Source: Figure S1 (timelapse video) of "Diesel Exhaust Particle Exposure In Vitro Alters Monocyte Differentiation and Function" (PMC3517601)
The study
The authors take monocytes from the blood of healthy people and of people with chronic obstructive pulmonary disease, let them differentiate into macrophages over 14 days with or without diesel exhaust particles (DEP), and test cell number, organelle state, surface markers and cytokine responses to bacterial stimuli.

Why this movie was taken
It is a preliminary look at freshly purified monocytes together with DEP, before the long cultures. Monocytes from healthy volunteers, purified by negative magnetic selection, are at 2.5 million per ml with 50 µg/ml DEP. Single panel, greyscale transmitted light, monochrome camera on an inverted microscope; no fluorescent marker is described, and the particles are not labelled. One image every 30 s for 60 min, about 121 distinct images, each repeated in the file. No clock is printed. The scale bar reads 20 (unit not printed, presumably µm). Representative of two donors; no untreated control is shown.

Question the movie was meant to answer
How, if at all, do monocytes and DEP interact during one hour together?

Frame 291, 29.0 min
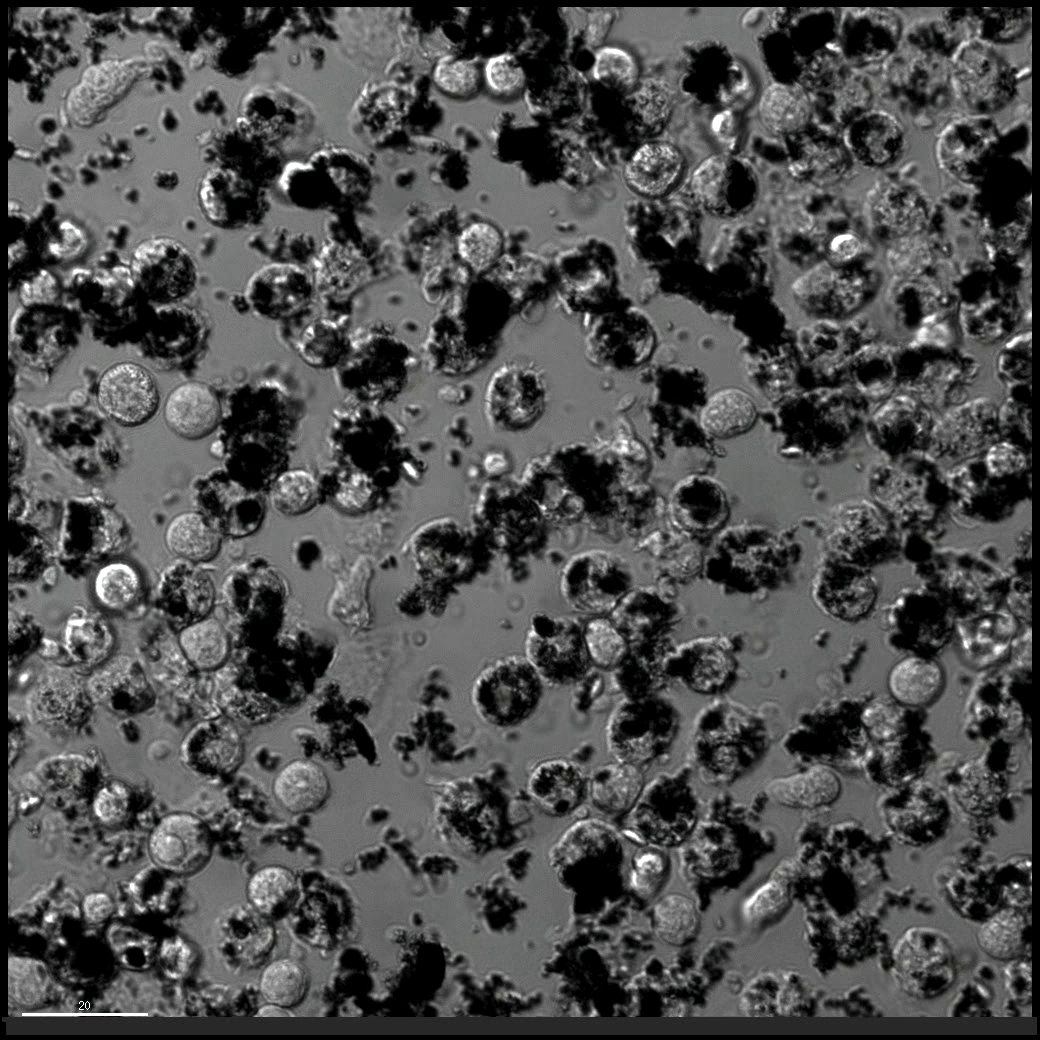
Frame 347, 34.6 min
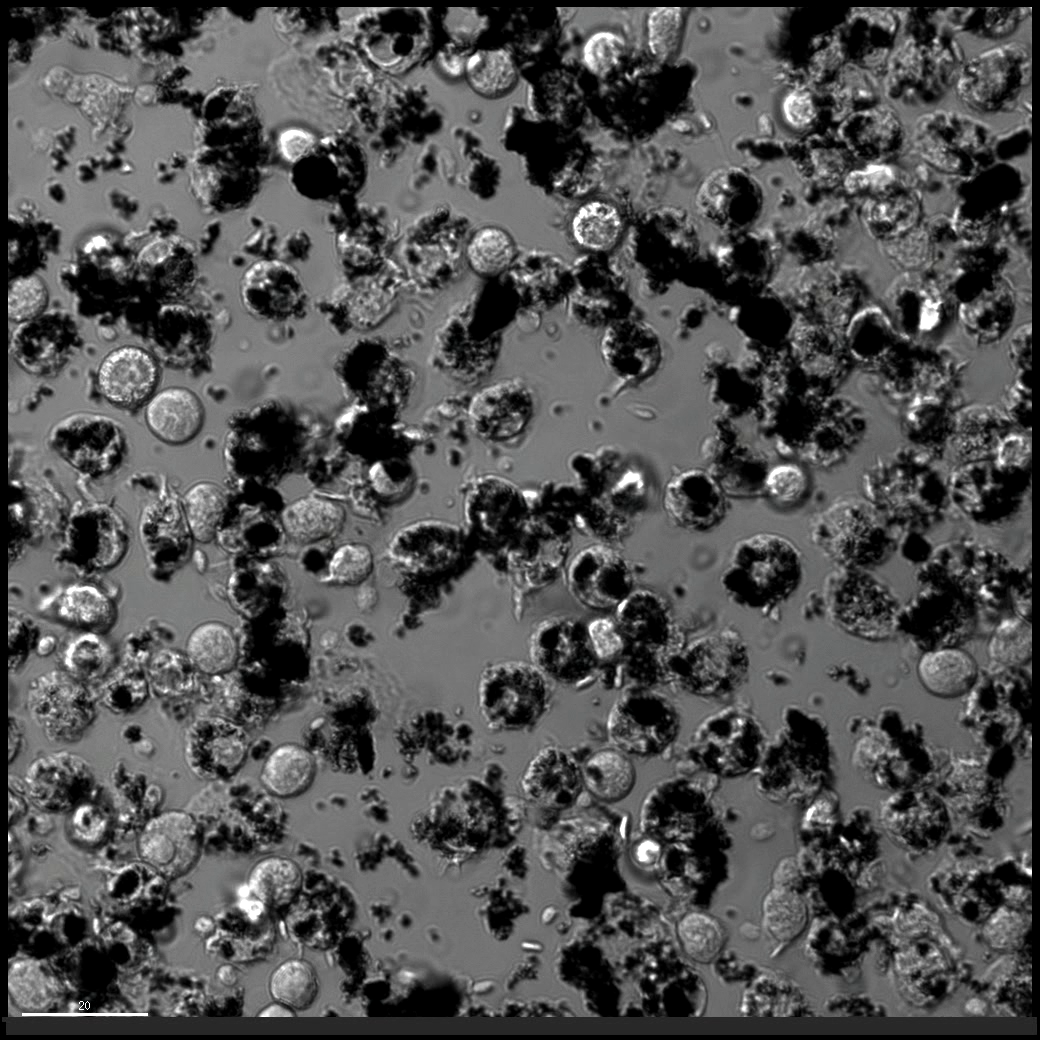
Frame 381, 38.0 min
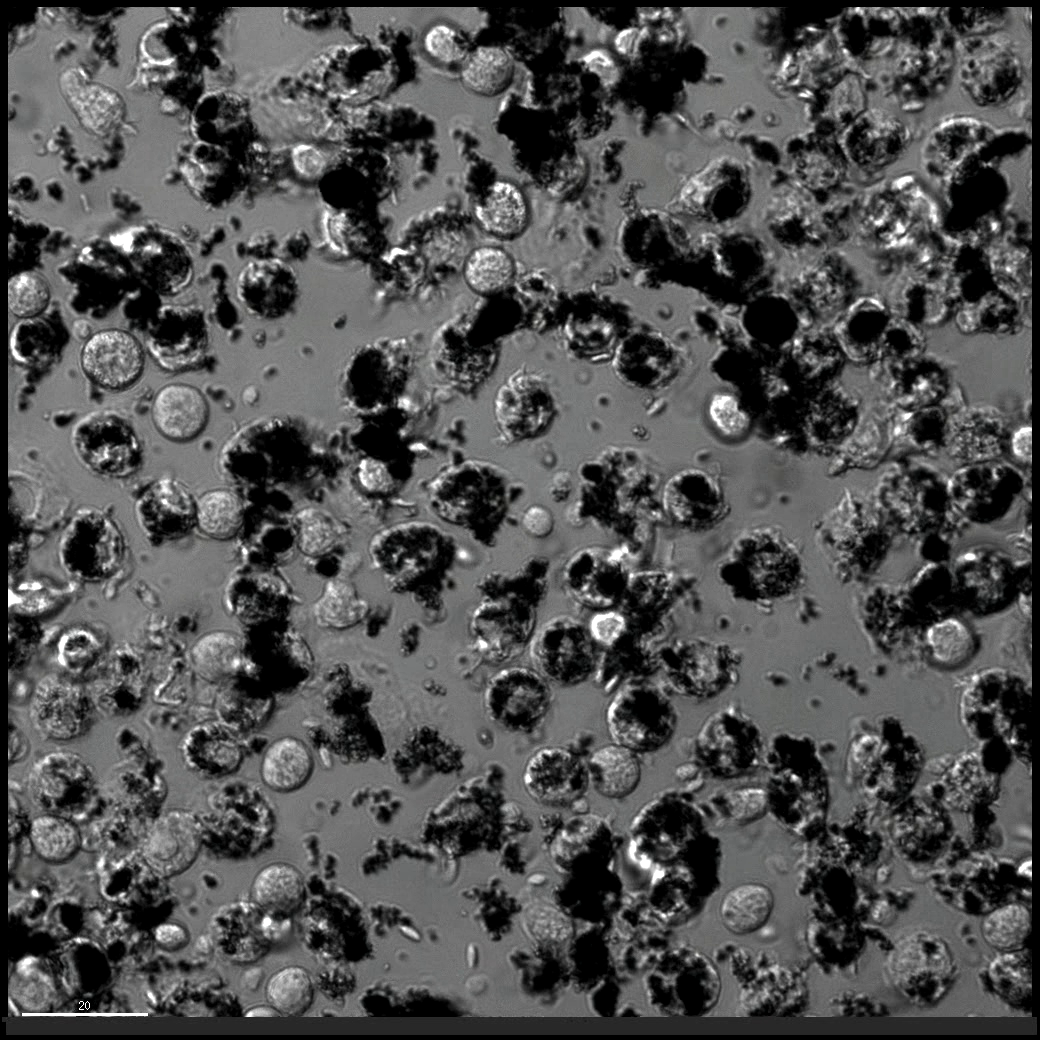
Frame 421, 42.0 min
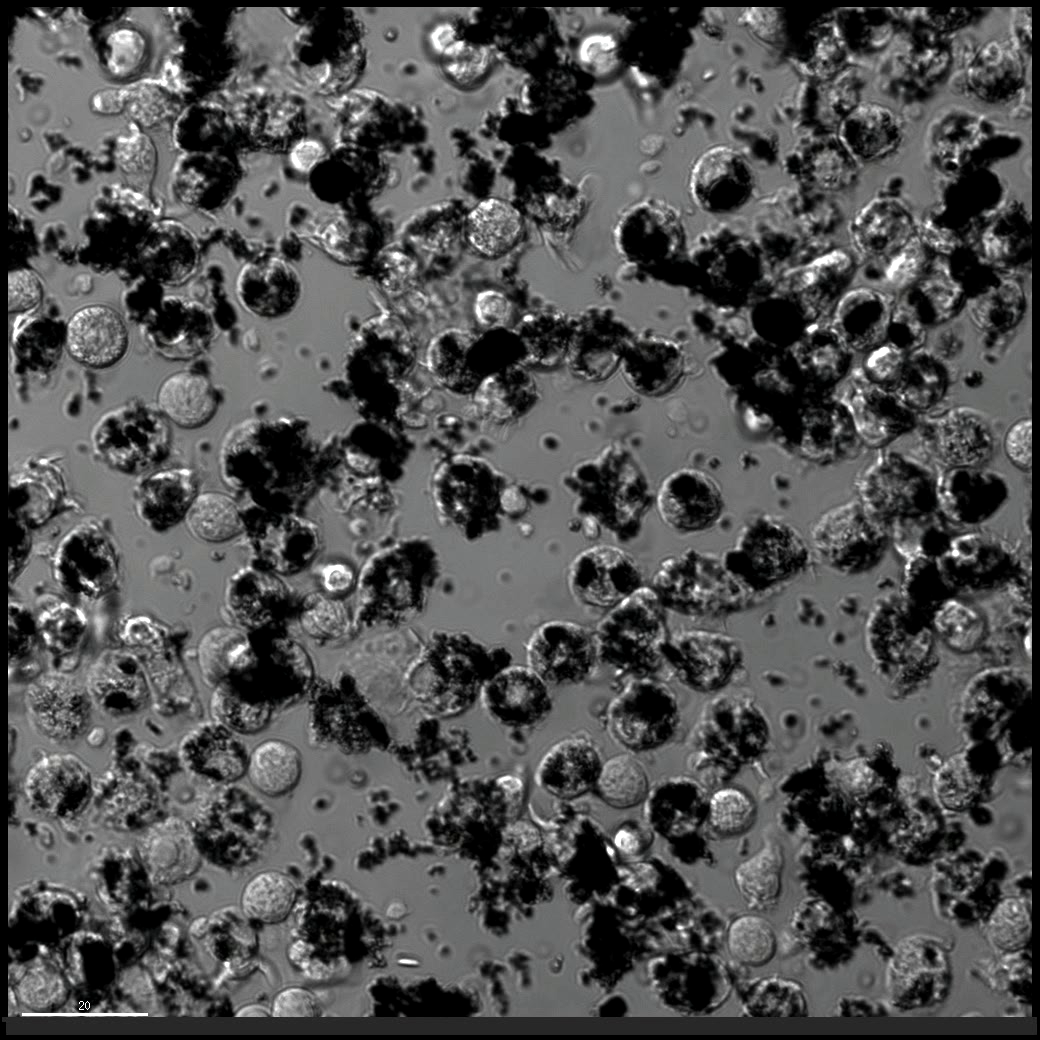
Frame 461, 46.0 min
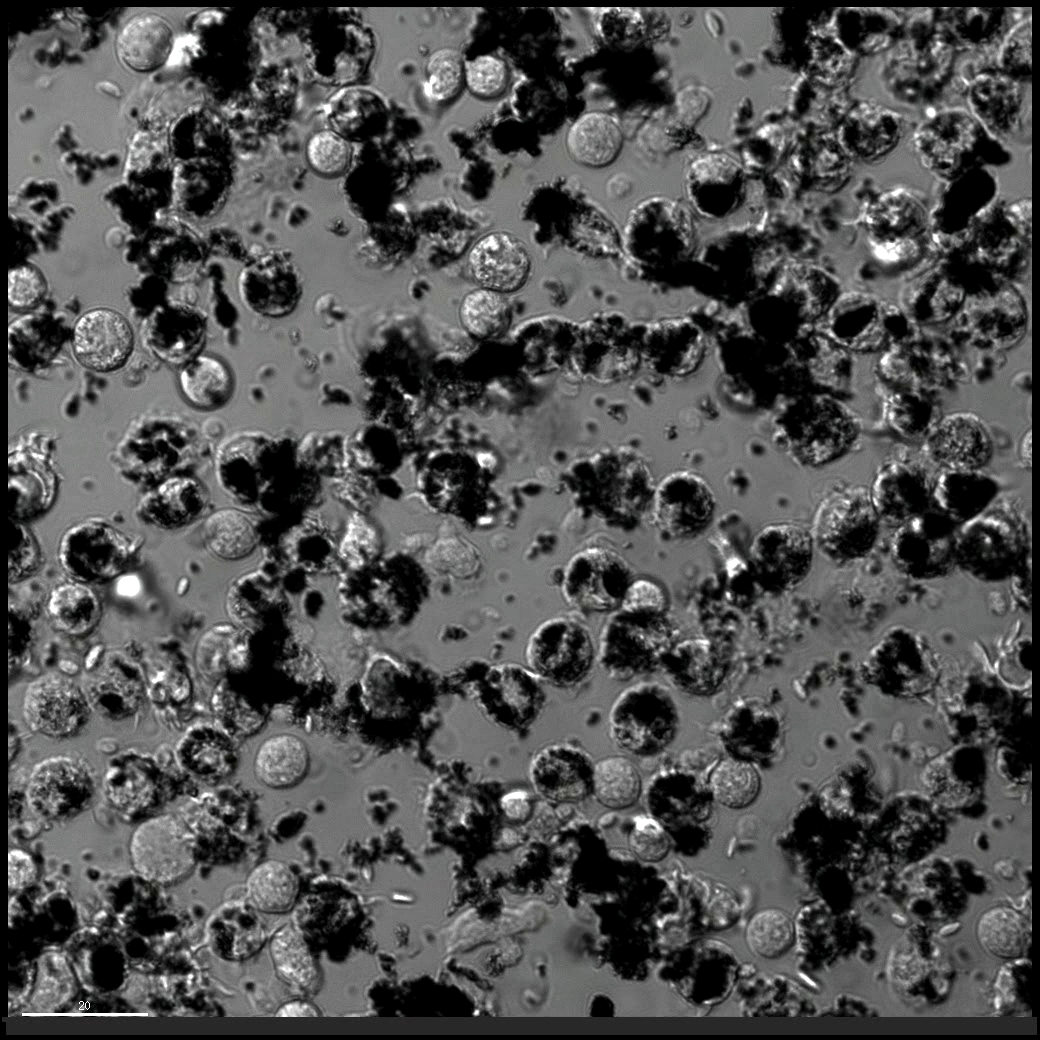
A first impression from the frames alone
Small clean spheres stay in contact with loaded cells or soot for tens of minutes without becoming loaded. The notes contrast clean and loaded cells as populations. Here two small, smooth, often bright spheres appear to keep company with particular cell-soot masses: one beside the round clump from about 29 min to at least 53 min, the other beside the right-hand clump from about 22 min to near the end, shifting with its neighbours. Prolonged contact without visible loading argues that lack of encounter does not explain cleanness. They could be contaminating lymphocytes conjugated to monocytes, monocytes lacking uptake receptors, or spheres trapped in a sticky aggregate.

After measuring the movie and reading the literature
Two small clean cells touch soot without loading
In a dish where most blood cells load themselves with diesel soot within an hour, two small cells stay beside a soot clump for about 30 and 60 minutes and still look clean, perhaps because they are not phagocytes, which this unlabelled movie cannot test.

What these cells are, and whether they truly adhere, cannot be tested here: there is no marker, no blocking antibody, one focal plane and no second movie. What is seen is narrower.

Most cells darken with diesel soot within the hour. The first reader noticed two small cells that stay beside soot masses and do not darken. Both (2 of 2) are real. I followed each through the distinct 30 s images. B sits against the same clump from the first image to the last, longer than reported; tracking supports this to 53 min and the eye thereafter. A comes out from behind its clump at about 25-29 min and stays beside it to the end, with brief gaps, so its contact is not unbroken.

Soot covers a fifth of the field, so touching it is easy. With the trajectories moved to random mostly free positions, contact fell from 89% to 34% (A) and from 94% to 41% (B); none of 400 placements matched either. They were picked for contact, so this overstates the case: of 16 clean spheres, five exceed chance and eleven do not. A and B share step motion with their own clump (0.33 and about 0.37), above every time-shifted null; other near spheres do not (-0.05, nine pairs). Against this, the coupling fades in some 20 min windows, and net drift does not single B out. Trapping in a moving mass would explain all of it.

Neither cell darkens. All eight spheres followed from 30 min to at least 53 min stay clean; the other eight tracks end sooner, and all were chosen as clean at 30 min. In B, M and T a dark spot leaves the cell face. So for A and B, lack of encounter is not why they look clean. That is the part of the reader's inference that holds.

Both are small, about 5-6.5 µm against 9.2 µm for loaded cells, and the preparation is only 91% CD14+. Contaminating lymphocytes or NK cells are the simplest reading, at 0.55. Clean cells of 8-9.5 µm and the absence of a significant size-contact link speak against extending it to all clean cells.

The source passages report only bulk uptake or binding; Figures 1, 3, 4 and 8 concern later cultures, and the supplied Figure S2 file is an unrelated chart. The nearest paper opened already shows T cells holding TiO2 on the membrane without internalising it (PMC5698724). What is left as new is contact time with soot for two unlabelled cells.

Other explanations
1. Monocytes lacking uptake. 0.25 for A and B, higher for larger clean cells (8-9.5 µm). For: contamination of about 9% may not cover all clean cells, which were not counted against loaded ones. Against: small size. No marker.
2. Passive trapping in a moving mass, no specific adhesion. 0.5; concerns why they stay, so compatible with the best explanation or rival 1. For: A has gaps, coupling is intermittent, unrelated slow cells drift as little. Against: nothing decisive; above-chance contact and co-movement fit trapping too.
3. Specific lymphocyte-monocyte conjugation. 0.1. For: such complexes exist in blood. Against: B's steadiest neighbour is the clump itself; A's neighbours change. No marker.
4. Different spheres replacing one another. <0.05 for B to 53 min, 0.1 for A; the 30 s strips look continuous.
5. Chance in a crowded field (soot covers 20-22%). Sufficient for 11 of 16 spheres; unlikely for A and B beyond selection bias.
6. Dead or rounded cells. 0.1. Brightness and shape change, but focus shifts can do that; no viability dye.

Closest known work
Nearest, PMC5698724 (opened, passages): TiO2 with human PBMC and whole blood; monocytes internalise, CD3+ T cells carry particles on the membrane without internalising. Same: contact or adhesion without uptake. Differs: TiO2, labelled cells, single-time cytometry. Left as new: live contact times with soot for two unlabelled cells, and grains leaving three cell faces.
PMC6592685 (opened, passages): T cell:monocyte complexes in blood, 30 of 105 with polarised LFA1/ICAM1. Differs: no particles or dwell times; in vitro formation failed.
PMC3517601 (source, opened): bulk uptake or binding only.
PMC5871943 (opened; only the abstract matched, no contaminant data).
PMC11148436 and PMC13622468 (not opened, search results only): monocyte subset phagocytosis; blood doublet atlas.

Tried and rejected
Global circle detection over-called cells; a first Hough script and a first tracker gave no usable output. Net displacement rejected as evidence of bonding. Random discs replaced by translated trajectories. B after 53 min and A before 29 min excluded from measurement (tracker on wrong object). Rejected: all clean cells being held in long contact (11 of 16 at chance); small size predicting contact (p 0.07, 0.30 without A and B); co-movement as a general property of touching spheres (other near pairs -0.05, n=9).

